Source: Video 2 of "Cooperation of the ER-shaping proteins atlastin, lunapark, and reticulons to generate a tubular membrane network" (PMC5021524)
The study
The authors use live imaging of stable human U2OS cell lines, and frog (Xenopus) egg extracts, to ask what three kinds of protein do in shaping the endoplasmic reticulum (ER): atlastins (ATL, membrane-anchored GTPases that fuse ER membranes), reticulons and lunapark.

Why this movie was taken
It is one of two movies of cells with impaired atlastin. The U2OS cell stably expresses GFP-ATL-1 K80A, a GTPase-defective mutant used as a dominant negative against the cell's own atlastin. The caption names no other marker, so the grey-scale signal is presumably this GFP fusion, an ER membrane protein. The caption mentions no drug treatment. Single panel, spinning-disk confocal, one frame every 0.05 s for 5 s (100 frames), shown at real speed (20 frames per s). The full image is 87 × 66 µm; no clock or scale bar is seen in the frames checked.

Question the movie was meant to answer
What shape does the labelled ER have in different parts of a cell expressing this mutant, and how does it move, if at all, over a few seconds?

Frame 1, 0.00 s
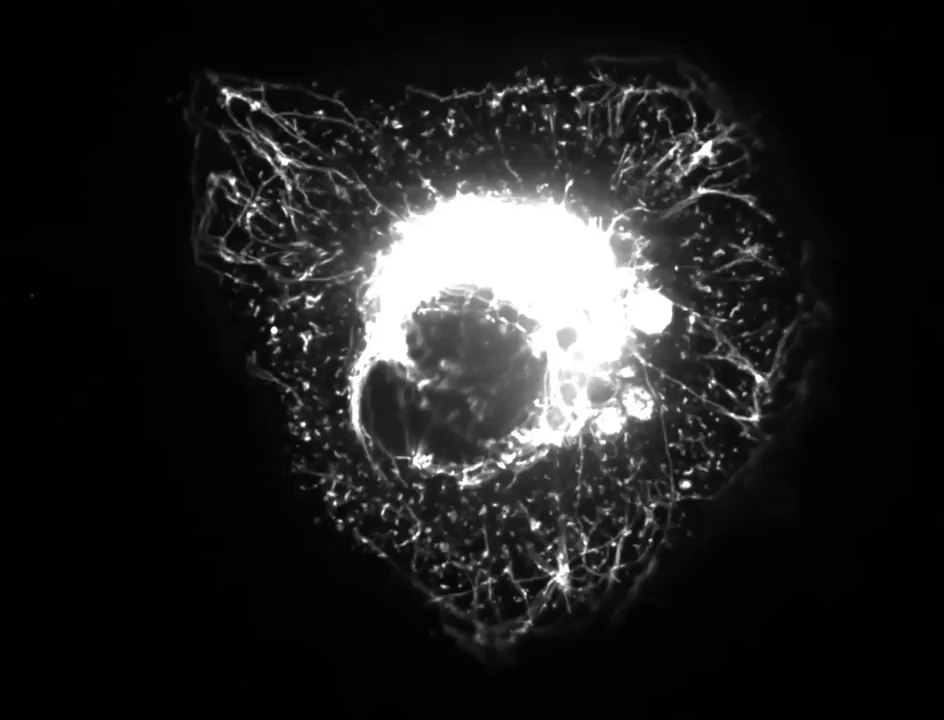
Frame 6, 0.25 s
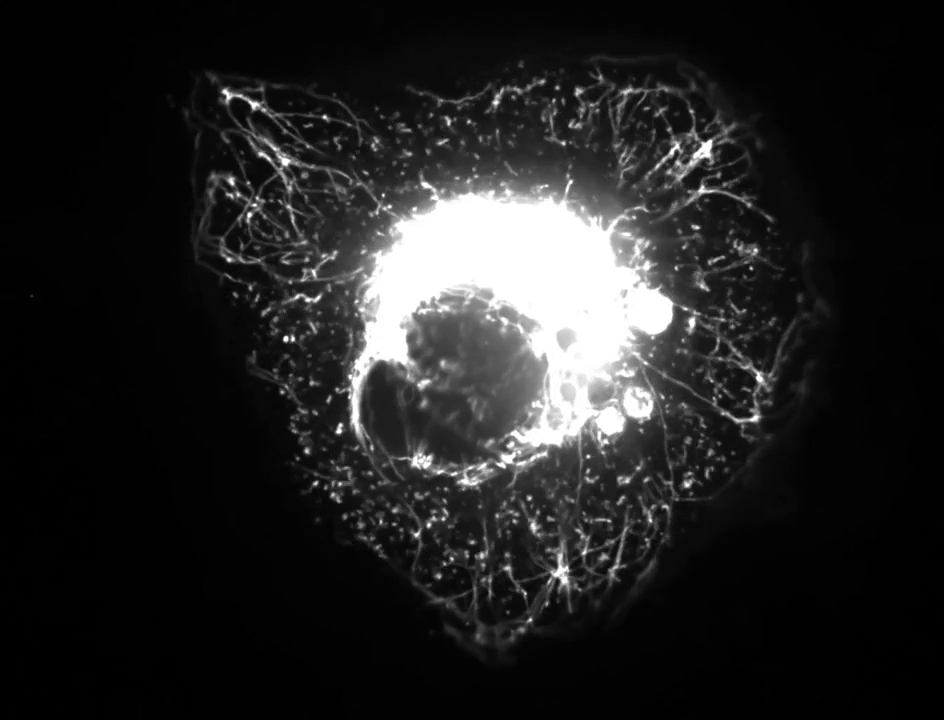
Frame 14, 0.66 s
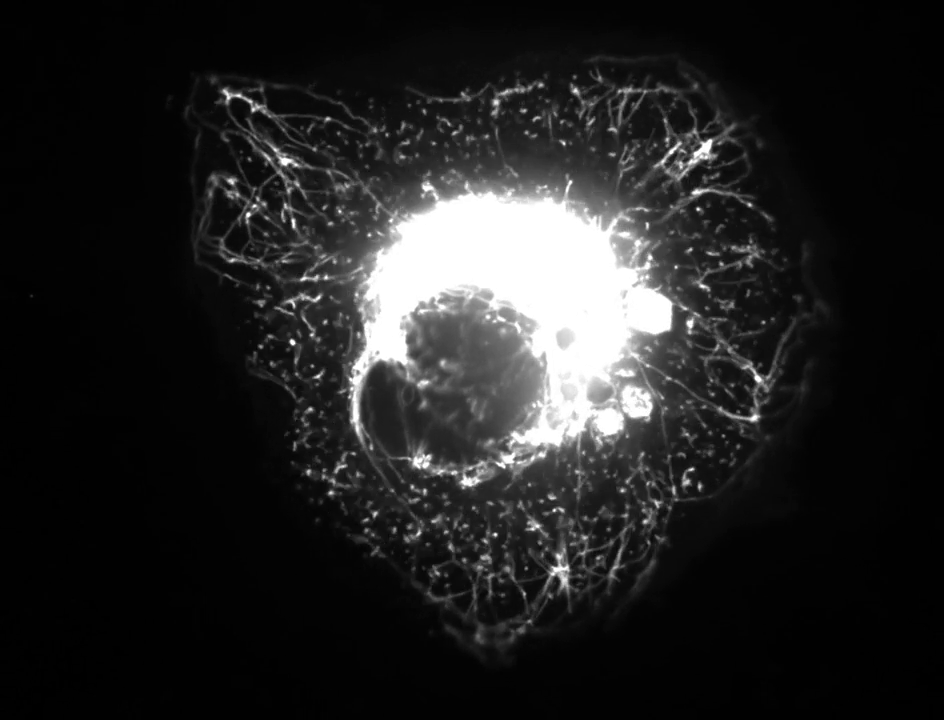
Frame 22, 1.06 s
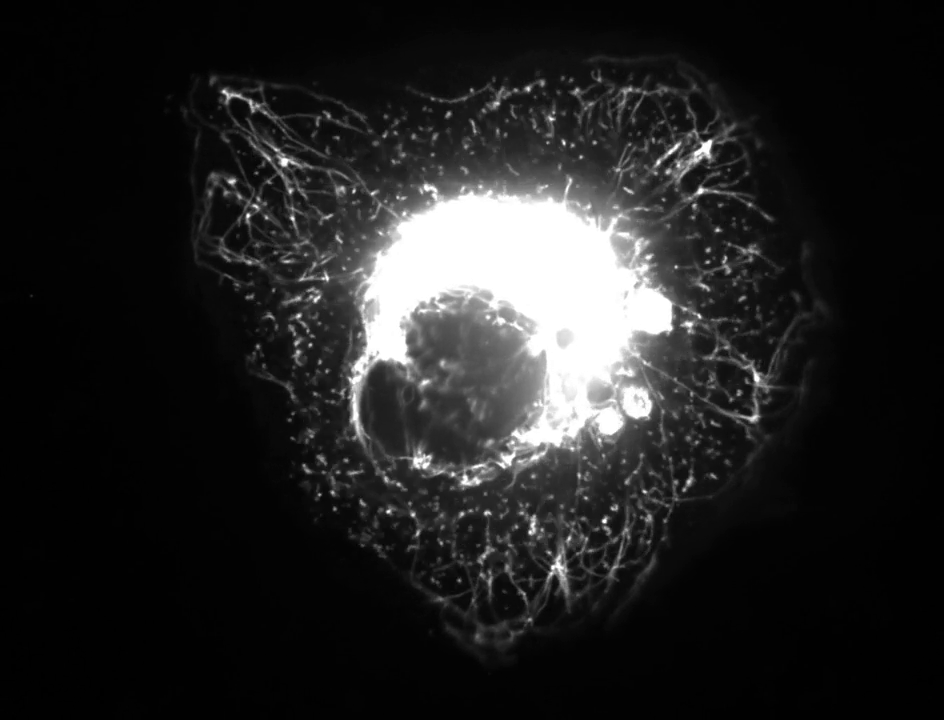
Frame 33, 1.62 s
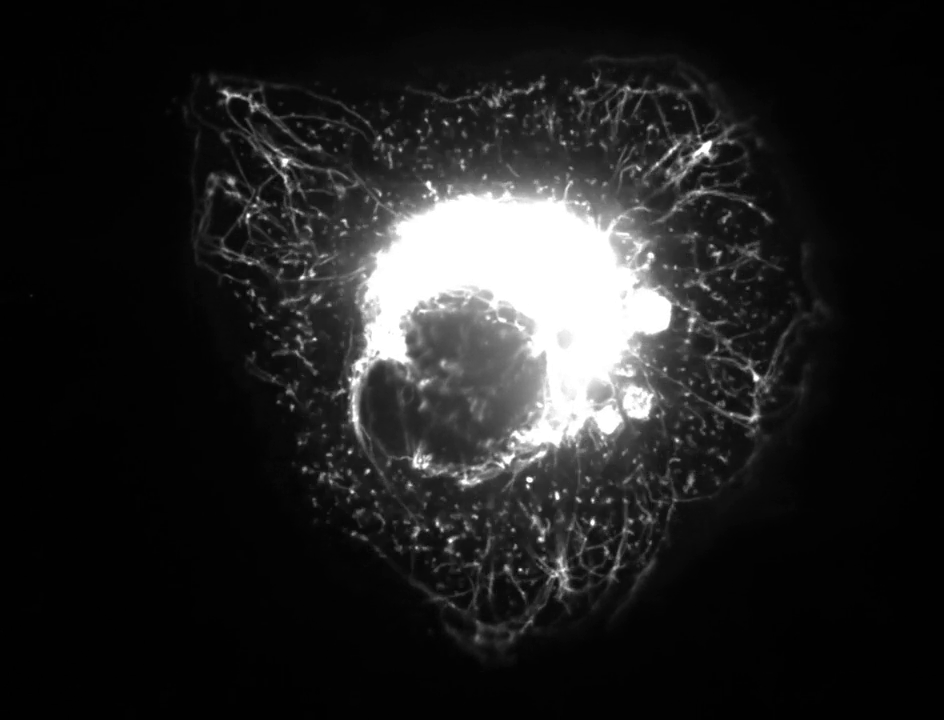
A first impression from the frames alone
ER fragments move almost as fast as in a water-like fluid, unusually fast for membrane bodies in cytoplasm. Seen: nearly all rods and puncta rearrange between frames 0.05-0.25 s apart, without shared drift. The one well-followed punctum moved about 1.3 µm net in 0.25 s, including one step of about 1 µm in 0.05 s. The notes put the apparent diffusion coefficient at about 1-2 µm²/s, as an upper estimate. Established: Stokes-Einstein gives a few µm²/s for a 0.2 µm sphere in water, and vesicles of that size in cytoplasm usually diffuse tenfold or more slower because of crowding and cytoskeletal mesh. Inference: once cut from the network, ER pieces may be almost unbound to motors, microtubules and other organelles, in cytoplasm that is unusually open or is actively stirred. A continuous ER network may itself normally help obstruct such motion. Tumbling, loss of focus and mistaken identity between frames could all inflate the estimate.

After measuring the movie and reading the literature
Cut-off ER pieces jitter unusually fast
In two cells whose endoplasmic reticulum has broken up, many loose pieces jitter randomly, at roughly one square micrometre per second in the more fragmented cell, faster than published values for small vesicles in another human cell line, provided the stated frame rate is right.

What cannot be tested here comes first: there is no independent clock, inert tracer, piece-size measurement, wild-type movie or drug movie. The cause of the motion is therefore open.

Cells expressing GTPase-defective atlastin lose much of their ER network, leaving tubules and loose pieces. The first reader saw the pieces rearrange between frames 0.05-0.25 s apart and guessed a diffusion coefficient of 1-2 µm²/s.

The rearrangement is real. Drift is about a pixel or less and no frames repeat. One-frame image correlation is 0.42-0.61 left of and below the nucleus, against 0.90 in the tubule-rich corner. Pieces are too crowded to track, so I measured how the correlation peak widens. First-step values reach at least 0.47 µm²/s in all 25 one-second blocks of five fragment regions in two cells; tubule corners give about 0.1-0.17. Shuffling abolishes the signal.

The two cells differ. In Video 1, 19 of 23 tiles are fast, and simulations with tumbling, blur and focus loss place it near 1-1.7. In the main movie only 13 of 32 tiles are fast and second-step values fall to 0.15-0.38. Fixed tubules pull the measure down in simulation, so its mobile pieces must exceed about 0.3, but their exact speed is open. A spot-pair test agreed in profile for Video 1 but failed as a number.

The interpretation holds only in part. Water would give roughly 3-7 µm²/s for 0.1-0.2 µm bodies, so 'almost water-like' is too strong, and size is unresolved because blurred points mimic rods. The speed is still notable: nanovesicles in HeLa move at 0.1-0.3 µm²/s. Missing tethers are plausible, since ER attachment slows condensates in U2OS; actomyosin stirring is too. An intact ER as obstacle is untested.

The main risk is the clock. Values scale with the caption's 0.05 s; the camera named may be too slow (from memory), and Video 5's caption conflicts with its frame count. Stable tubules argue against a ten-fold error.

The source paper already says the vesicles 'rapidly moved around the cell' and repeatedly shows moving fragments beside still tubules. I found no number there or elsewhere. This is a new, quantified case of passive vesicle motion, firm in one cell and needing a tracer and a checked clock.

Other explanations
1. Time base longer than stated (15-20%). For: 87 × 66 µm fits a 1344 × 1024 chip of 6.45 µm pixels at 100x, and from memory (unverified) the ORCA AG named in Methods is slower than 20 frames/s full-field unless heavily binned; captions are not fully reliable (Video 5: 0.2 s for 5 s is 25 frames but 96 distinct frames exist; Video 2's cell is cited as panel A but matches panel E). Against: tubules change little over the movie (0.65 at lag 80), so a 10-fold error is unlikely; 1.2-2-fold is possible. Binning test undecided.
2. Mistaken identity or blinking of fixed tubules as the main cause (under 5%). Against: shuffling gives zero, fixed structures give 0.02 in simulation and about 0.1-0.17 in the cells, and they lower the measure.
3. Tumbling, focus loss and blur (10% as the whole explanation). Simulations including them still need about 1 for Video 1.
4. Motors or shared flow (under 5% as main drive). No ballistic widening; isotropy tested only in Video 1.
5. Pieces are small vesicles, not 0.2 µm bodies (about 40%, compatible with the best reading); it makes the speed less surprising. The paper itself says 'small vesicles'.
6. Active stirring by actomyosin (cannot tell); known to raise droplet mobility in HeLa.

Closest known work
PMC10587482 (opened by keyword), nearest: 'Passive diffusion accounts for the majority of intracellular nanovesicle transport'. Same: small membrane bodies in human cells moving mainly by passive diffusion, spinning disk at 60 ms. Differs: HeLa nanovesicles, D 0.1-0.3 µm²/s, with drug and ATP tests; quotes 0.5 for 40 nm particles in HEK293. It warns that tracking fails at high density. Left as new: only a value near 1 µm²/s for fragmented ER, from one cell mainly, in another cell line, without tracer.
PMC10541124 (opened): actomyosin and ATP raise droplet mobility in HeLa; not ER.
PMC12262303 (opened): in U2OS, condensates slowed by ER attachment while 40 nm-type GEM particles move near theory; no fragmented ER.
PMC6876568 (opened): reticulon/atlastin balance and ER fission; no fragment diffusion in passages read.
PMC5102109 (opened): fragmented-ER inclusions; no fragment diffusion coefficient in passages read.
PMC7112762 (opened, a check, no keyword match): mobile ER-derived vesicles, from abstract only.
PMC5021524: source, qualitative.

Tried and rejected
Particle linking (too dense). Spot-pair displacement test: mean-square output failed calibration, only profile shape kept. High-q Fourier slopes (noise, codec, static signal). Low-q Fourier D of 1.9-2.0 in Video 1, not used as the estimate because it also counts focus loss. Late-lag peak widths (biased by slow pieces). Fast/slow mixtures: 30% at 0.1 µm²/s gives 0.20, too low for Video 1. Video 5 as control: 1.0 if dt = 0.05 s, 0.25 if 0.2 s. Camera-binning test undecided. Size from outline not diagnostic. Nine literature searches found no published diffusion coefficient for fragmented ER.

